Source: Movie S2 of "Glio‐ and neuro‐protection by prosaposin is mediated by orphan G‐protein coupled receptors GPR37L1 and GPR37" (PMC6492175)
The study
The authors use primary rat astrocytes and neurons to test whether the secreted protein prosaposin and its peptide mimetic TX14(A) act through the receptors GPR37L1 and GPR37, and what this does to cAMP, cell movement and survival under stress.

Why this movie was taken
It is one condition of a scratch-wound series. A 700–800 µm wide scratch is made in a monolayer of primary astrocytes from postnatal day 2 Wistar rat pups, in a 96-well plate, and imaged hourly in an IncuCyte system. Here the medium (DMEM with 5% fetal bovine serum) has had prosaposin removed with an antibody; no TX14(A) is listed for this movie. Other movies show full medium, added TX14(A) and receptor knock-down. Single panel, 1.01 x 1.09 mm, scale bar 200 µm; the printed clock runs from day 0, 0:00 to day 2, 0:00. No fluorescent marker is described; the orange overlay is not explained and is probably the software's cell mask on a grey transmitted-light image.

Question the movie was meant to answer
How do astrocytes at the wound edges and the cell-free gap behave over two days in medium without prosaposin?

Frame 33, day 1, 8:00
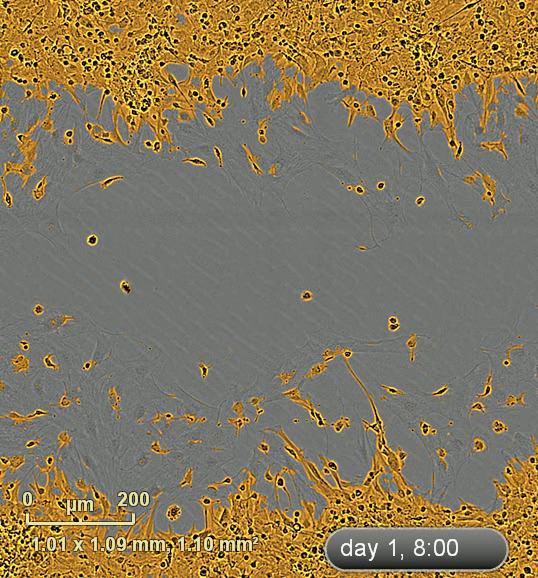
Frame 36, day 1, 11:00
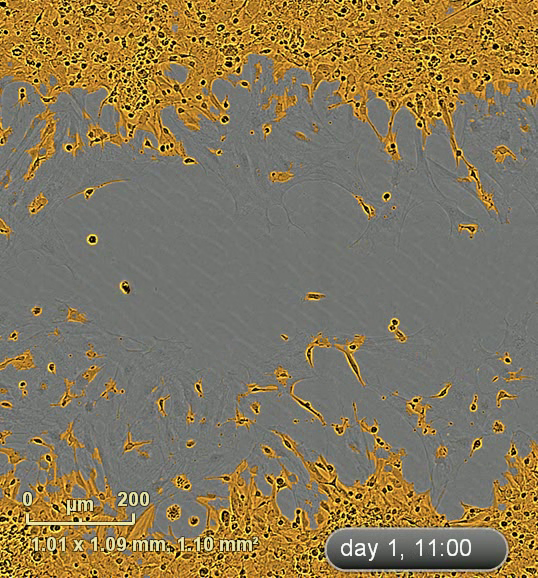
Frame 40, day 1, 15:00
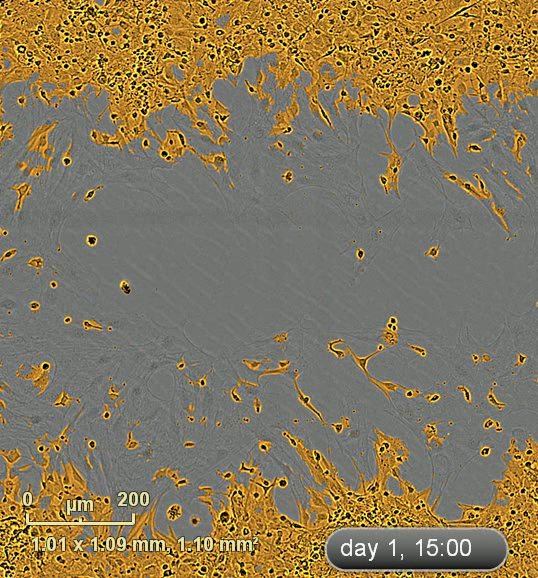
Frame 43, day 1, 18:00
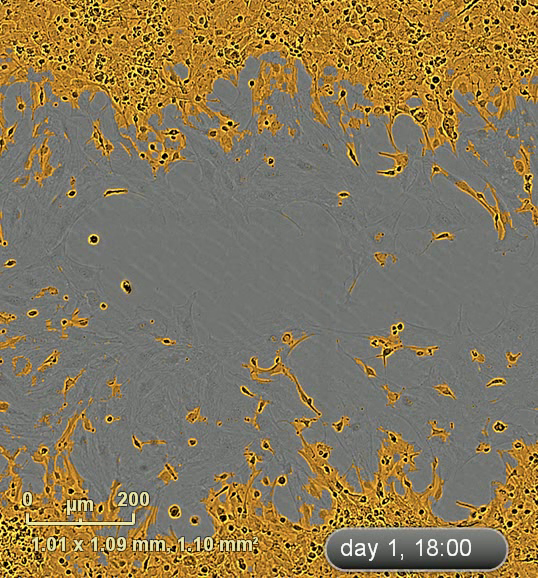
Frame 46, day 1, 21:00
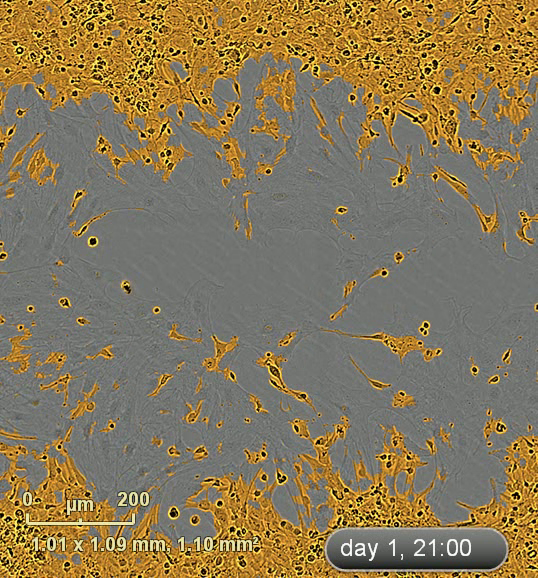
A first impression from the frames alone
A rounded doublet persists for 16 hours and small cells repeatedly gather against it. Frames: a tight pair of dark, bright-rimmed round bodies appears at day 1, 8:00 and is still present at day 2, 0:00, looking like two or three lobes late on. It never respreads, unlike other reversibly rounded cells. From about 14:00 thicker cell material sits against it almost every time it is seen, and by midnight this is a broad granular mass. Known: dying cells can release signals that attract phagocytes, and microglia gather around and engulf corpses. Inference: the pair could be a failed or dead division product, or a corpse acting as a hub. The mass could also be one thickened astrocyte, or small cells meeting there by chance. The notes mention the doublet only at its appearance.

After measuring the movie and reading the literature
Rounded cell remnant meets glia as sheet arrives
One small crawling cell appears to round into a tight pair, later a triplet, that does not spread again for 16 hours while other cells collect beside it; in this one movie, all three of three rounded bodies examined gained close neighbours only once the astrocyte sheet was near, so chance or contact explains the gathering at least as well as attraction over a distance.

What is missing comes first: nothing in this movie marks death, nuclei or cell type, and hourly images cannot follow individual visitors. Cause and identity are therefore untested.

As astrocytes creep into a scratch they meet small crawling cells and rounded bodies left in the gap. The first reader saw one rounded pair that lasted 16 hours and seemed to draw cells to it. The body is real; the drawing-in is not established.

It appears to come from a small cell that crawled in the gap for many hours, shifted at frame 32 and was replaced by two tight lobes at frame 33. At frame 36 another small cell lies against it, and from frame 37 there are three lobes, which persist to the end. It is a doublet for four hourly frames and a triplet afterwards. Nothing respreads. One pair in Movie S4 that looks like a true division is spread within about two hours, so a dead or failed cell is the better reading.

Material does build up beside it. The ring around it is no fuller than elsewhere in frames 33-37, then fuller than about 97% of shifted positions in frames 38-49, and joined to neighbouring material in 9 of 12 late frames. But nearly all of it is on the astrocyte side (0.293 against 0.007), deeper places are often as crowded, core counts barely exceed those at control bodies, and the site was chosen because it looked crowded. The final broad mass is several bodies and thick material seen in that form only in the last image.

Two other rounded bodies serve as controls. In the frames sampled each had no lasting neighbour for over thirty hours, apart from passing cells early on, and each gained one at frames 47-49 with the astrocyte edge near. So 3 of 3 bodies fit contact near the sheet. Against this, the edge lay near one of them for hours before contact, the two controls gained far less material than the triplet, and three hand-picked bodies in one well prove nothing. A chemical call is less likely, not excluded.

The paper does not mention this. Its movies and Figure 3 serve wound closure; cultures were mildly shaken to remove microglia, so some may remain. Astrocytes gathering dead cells on contact after a scratch are already published with death staining and electron microscopy (PMC3312890), and microglia populate such gaps (PMC9462431). A long-lived pair was found in 0 of 4 other movies, of which only one is a fair test.

Verdict: probably a corpse met on contact, an ordinary event. Only the order, astrocyte edge first and small cells after, merits a labelled repeat.

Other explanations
1. Corpse as a chemical hub that recruits microglia (about 15%). For: most crowded site at the front latitude (0 of 617 front-matched paths as high), touched in 9 of 12 late frames, crowding stronger than at the two control bodies. Against: no excess in the first 4-5 h, none on the open side, 2 of 2 control bodies without lasting neighbours for over 30 h. A body may differ in when or whether it signals, so this is not excluded.
2. Chance: small cells collect on thick astrocyte just behind the front and the triplet lies beside that spot (about 20%). For: deeper positions as crowded (22-56% of paths), core counts barely above control bodies, site picked after seeing it, one object. Against: front-matched paths never as high.
3. Living daughters that stay round, third lobe from a second division (about 10%). For: pair forms within one hour. Against: no respreading in 16 h, unlike the single S4 pair; unequal lobes.
4. Within the death reading, fragmentation of one cell or accretion of the frame-36 visitor: cannot be separated at hourly sampling.
5. Mass is one thickened astrocyte: disfavoured by separable bodies at frame 48, though astrocyte material may be part of it.
6. Overlay artefact: rejected for the bodies; partly true of the block outline at frame 49.

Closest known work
Nearest, opened (passages): PMC3312890. After scratch injury of mouse neural cultures, time-lapse shows astrocyte processes adhering to dead cells and dragging them to the cell body; single astrocytes often hold several condensed cells; engulfment by TEM and confocal. Same: scratch, dead-looking loose bodies, handling on contact with astrocytes. Differs: stem-cell-derived mixed culture, death stained, no stress on small cells. What is left as new: only the possible order, astrocyte edge first and small cells after, in 3 of 3 unlabelled bodies.
PMC9462431 (opened, passages): microglia populate and proliferate in the gap of astrocyte-microglia scratch cultures. Differs: fixed and stained, no corpse.
PMC9592609 (opened, passages): cultured astrocytes take up microglial debris; microglia can too in vitro. Differs: added debris, no wound.
PMC7037200 (opened, passages): live scratch assay with and without microglia; passages read do not describe gathering at dead cells.
PMC10820749 (abstract from search only, a check, not opened): Mueller glia contact dying cells first, then often hand them to microglia in zebrafish retina. Closest to the astrocyte-first order, but in vivo and labelled.

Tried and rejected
A strict round-body detector found no tracks, not even the known object, so its negative was discarded. The detector of a check gives many tracks that are debris lines or crowded cells and was used only to choose crops. Another tracked body in S2, near (339,426), sat amid thick material within the sheet throughout and cannot test the order. Flat overlay fill as the explanation of the final mass was tested and rejected. Drift was tested and rejected for frames 42-49. Lobe area could not decide whether the third lobe is a split or the visitor. Visitors could not be followed at hourly intervals, so visit rate and dwell time were not measured.

